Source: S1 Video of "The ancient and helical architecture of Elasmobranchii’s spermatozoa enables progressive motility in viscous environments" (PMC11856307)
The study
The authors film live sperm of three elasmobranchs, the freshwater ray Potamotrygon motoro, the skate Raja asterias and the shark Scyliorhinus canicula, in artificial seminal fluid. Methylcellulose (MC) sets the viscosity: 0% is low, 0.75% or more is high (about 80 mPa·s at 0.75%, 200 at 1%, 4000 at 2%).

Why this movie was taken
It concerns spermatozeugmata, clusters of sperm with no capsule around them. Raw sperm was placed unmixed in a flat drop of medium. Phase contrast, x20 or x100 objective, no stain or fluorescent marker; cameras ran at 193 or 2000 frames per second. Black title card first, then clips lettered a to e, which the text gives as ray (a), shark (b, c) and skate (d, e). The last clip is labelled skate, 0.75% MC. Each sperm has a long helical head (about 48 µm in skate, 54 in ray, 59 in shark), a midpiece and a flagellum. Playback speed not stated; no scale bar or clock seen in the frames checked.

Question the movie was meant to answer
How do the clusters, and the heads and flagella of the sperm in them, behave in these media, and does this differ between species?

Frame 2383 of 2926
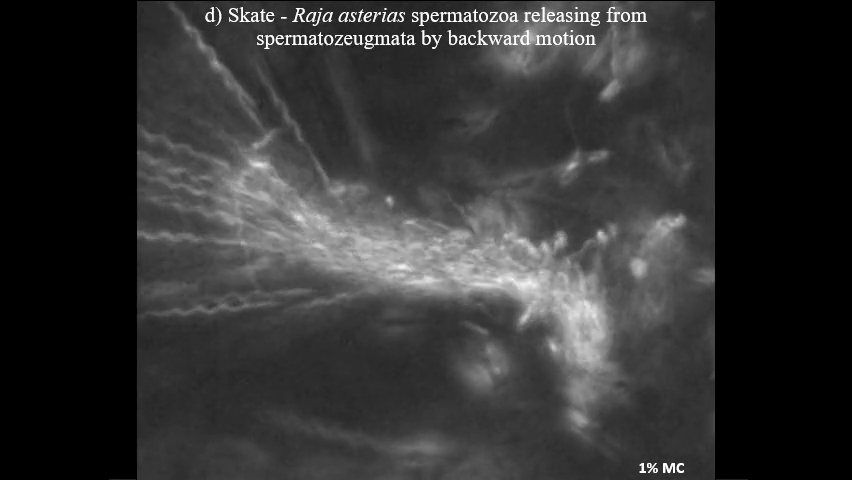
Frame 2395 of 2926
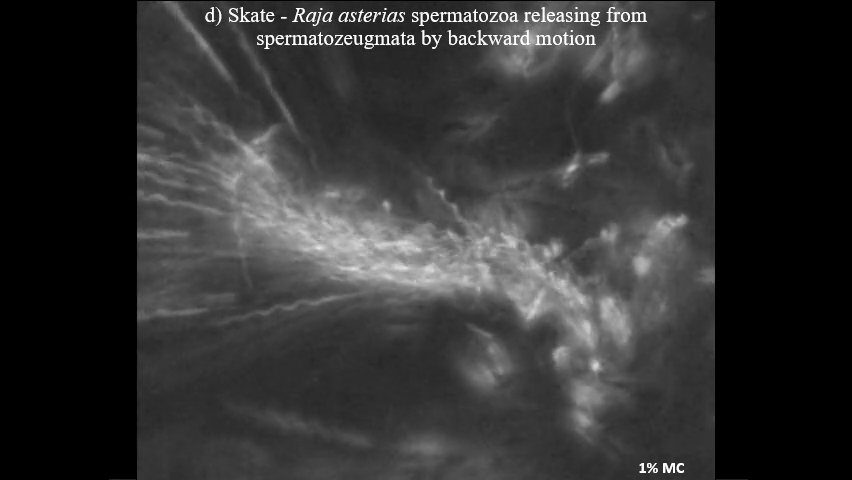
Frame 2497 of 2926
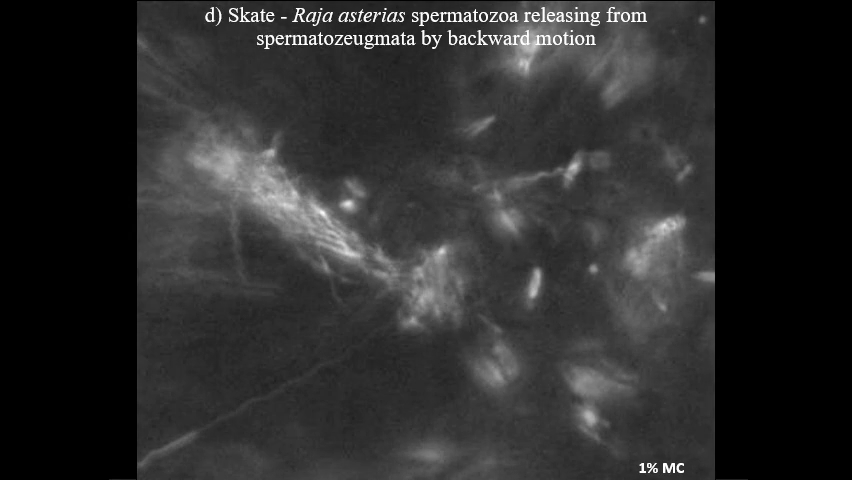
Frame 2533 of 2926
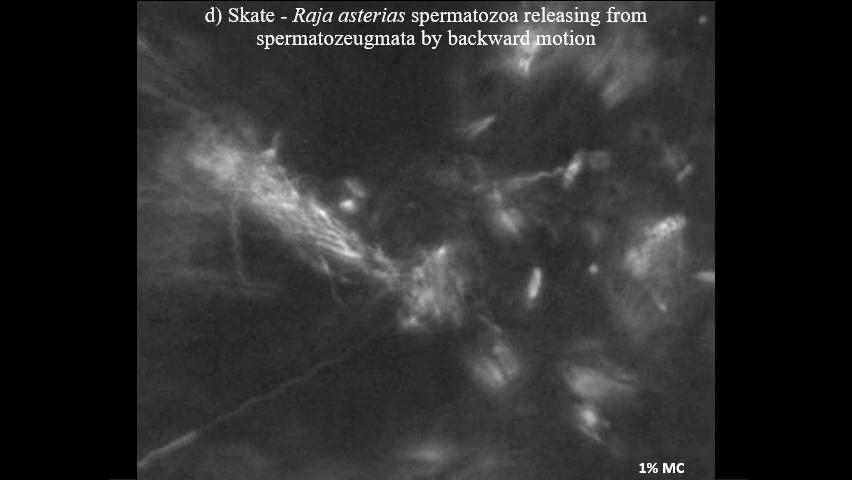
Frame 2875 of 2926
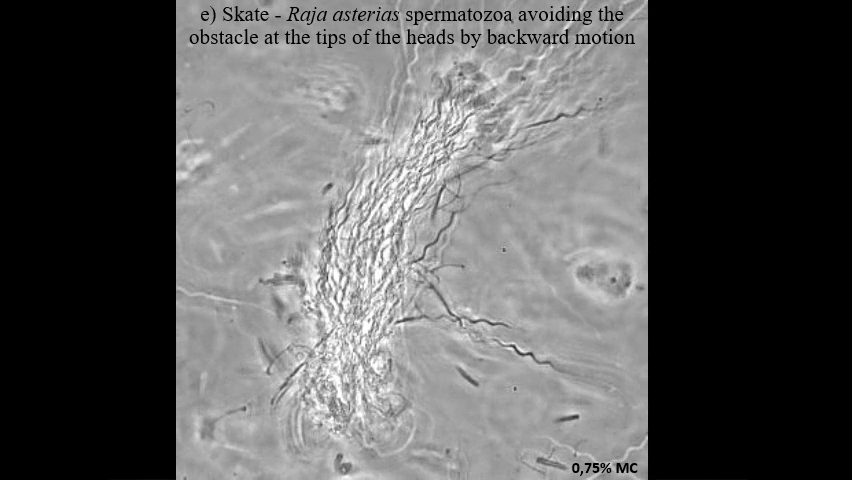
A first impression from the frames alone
Many heads withdraw together while the cap stays almost in place. Seen: between these frames the comb of tips leaves the cap and a gap opens across the column, while the cap hardly moves; dark wavy heads and looped threads appear on the right flank. Simultaneous retreat needs either coordinated reversal of flagellar thrust or a shared mechanical recoil of the compressed bundle. Inference: a helical head that cannot rotate freely among meshed neighbours may be unable to screw out forward, so pulling back would be useful. Flagellar wave direction is not resolved.

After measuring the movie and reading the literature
Skate sperm heads back away from a plug
In one filmed clump of skate sperm, the front of moving heads drew back from a lump of debris that had just been pushed forward, while wave crests ran toward the lump, which fits the backward swimming that the authors already name in the clip's own title.

What could not be tested comes first. Only every fifth frame was supplied, single flagella and single heads were not followed, there is no inactive control, and wave direction could not be read in the second skate cluster. Everything below is one cluster and one event.

A skate cluster in clip e is a column of parallel sperm with a lump of granular material on the head tips. The first reader saw the heads leave this cap together while it stayed nearly still.

The withdrawal is real. Dark tips lie in the cap at frames 2611-2636, and a gap spans the column by 2696-2741. With the cap held fixed, the moving front retreats 8-13 px in 5 of 6 lanes between about 2666 and 2726, roughly 6-10 µm by the Fig 3B bar. The sixth lane, on the left flank, emptied earlier and then refilled. 'Together' holds only to about 20-25 file frames. Stage motion and editing do not explain it.

The cap is not still throughout. It is pushed forward 26 px between 2576 and 2666, about 14 of them inside the reader's window, and only then rests. The gap is part cap advance, part retreat.

Wave direction can be partly read from the bundle. At 2671-2716, 33 of 36 coherent measurements run toward the cap and 3 away, all at one step near the sampling limit. Heads moving one way while crests run the other fits self-driven backward screwing better than recoil, which should carry crests along with the heads. The phase step rises smoothly from near zero, which argues against aliasing.

Several measurements limit this. The base of the column keeps the opposite direction until well after the top has changed, so one bundle-wide switch is not shown. The outer lanes are weak or mixed. The cap-ward signal persists at about 2760-2806 while the column advances, where translation can explain much of it. No stop after forward beating is seen, because the clip begins at low activity. I put active backward screwing at about 70%; flagellar reversal, head spin and the cause of the cap's advance are inferred.

The finding is the authors' own. The clip's title says the sperm avoid an obstacle at the head tips by backward motion, and the Results describe wave reversal, unscrewing and the same switch for obstacles. The Discussion treats backward swimming as already known. S4 clip e labels one ray sperm doing it, and Drosophila sperm also travel tail first (PMC3098850). What is left as new is a set of numbers for one event, so the score is low.

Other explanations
A. Passive recoil of a compressed bundle, about 10%. For: the base unfolds and the column straightens from 2546 to 2626. Against: recoil should carry crests with the heads, but 33 of 36 coherent band-steps go the other way. No inactive control exists.
B. The cap alone moves away, about 5% as the whole story. For: 14 px cap advance inside 2628-2666. Against: cap within 2 px from 2666 to 2726 while 5 of 6 lane fronts fall.
C. Normal head-to-tail waves aliased by five-frame sampling, about 10%. For: steps reach 0.3-0.47, near the limit, and one step wraps. Against: smooth climb from near zero.
D. Front falls because heads slide sideways or out of focus, about 5%. For: flank heads leave to the right and the far-left lane empties early. Against: the fall is gradual in the five central lanes. Not excluded, as no single head was followed.
E. Independent versus shared trigger: cannot be told; timing is resolved only to about 20-25 file frames and neighbours may be coupled mechanically.
F. Stage pan, edit or splice: rejected for the window.

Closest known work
PMC11856307 (source paper, opened): nearest; same clip, same event and same mechanism in words. Left as new: only numbers for one event (front retreat, cap advance, crest direction, later change at the base).
PMC3098850 (Köttgen et al. 2011, opened): Drosophila sperm move tail first in the female tract; same in being reverse sperm motility, differs in having no bundle release, helical elasmobranch head or obstacle.
PMC13031697 (sperm-bundle synchronization; abstract only, not opened): synchrony in bundles, no reversal in the part seen.
The source's refs 47 and 68 were not found or opened.

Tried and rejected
Fronts before about 2656: rejected, because the moving cap itself reads as active. Omega-k spectra alone: ambiguous near 0.4 cycles per sample, so frame-pair phase was added. First debris registration: unstable, replaced by chained tracking. Clip d kymographs: too blurred for wave direction. My first draft's claims that all lanes turn together before detachment, and that a stop is seen, are withdrawn: the basal band lags and the clip begins at low activity.

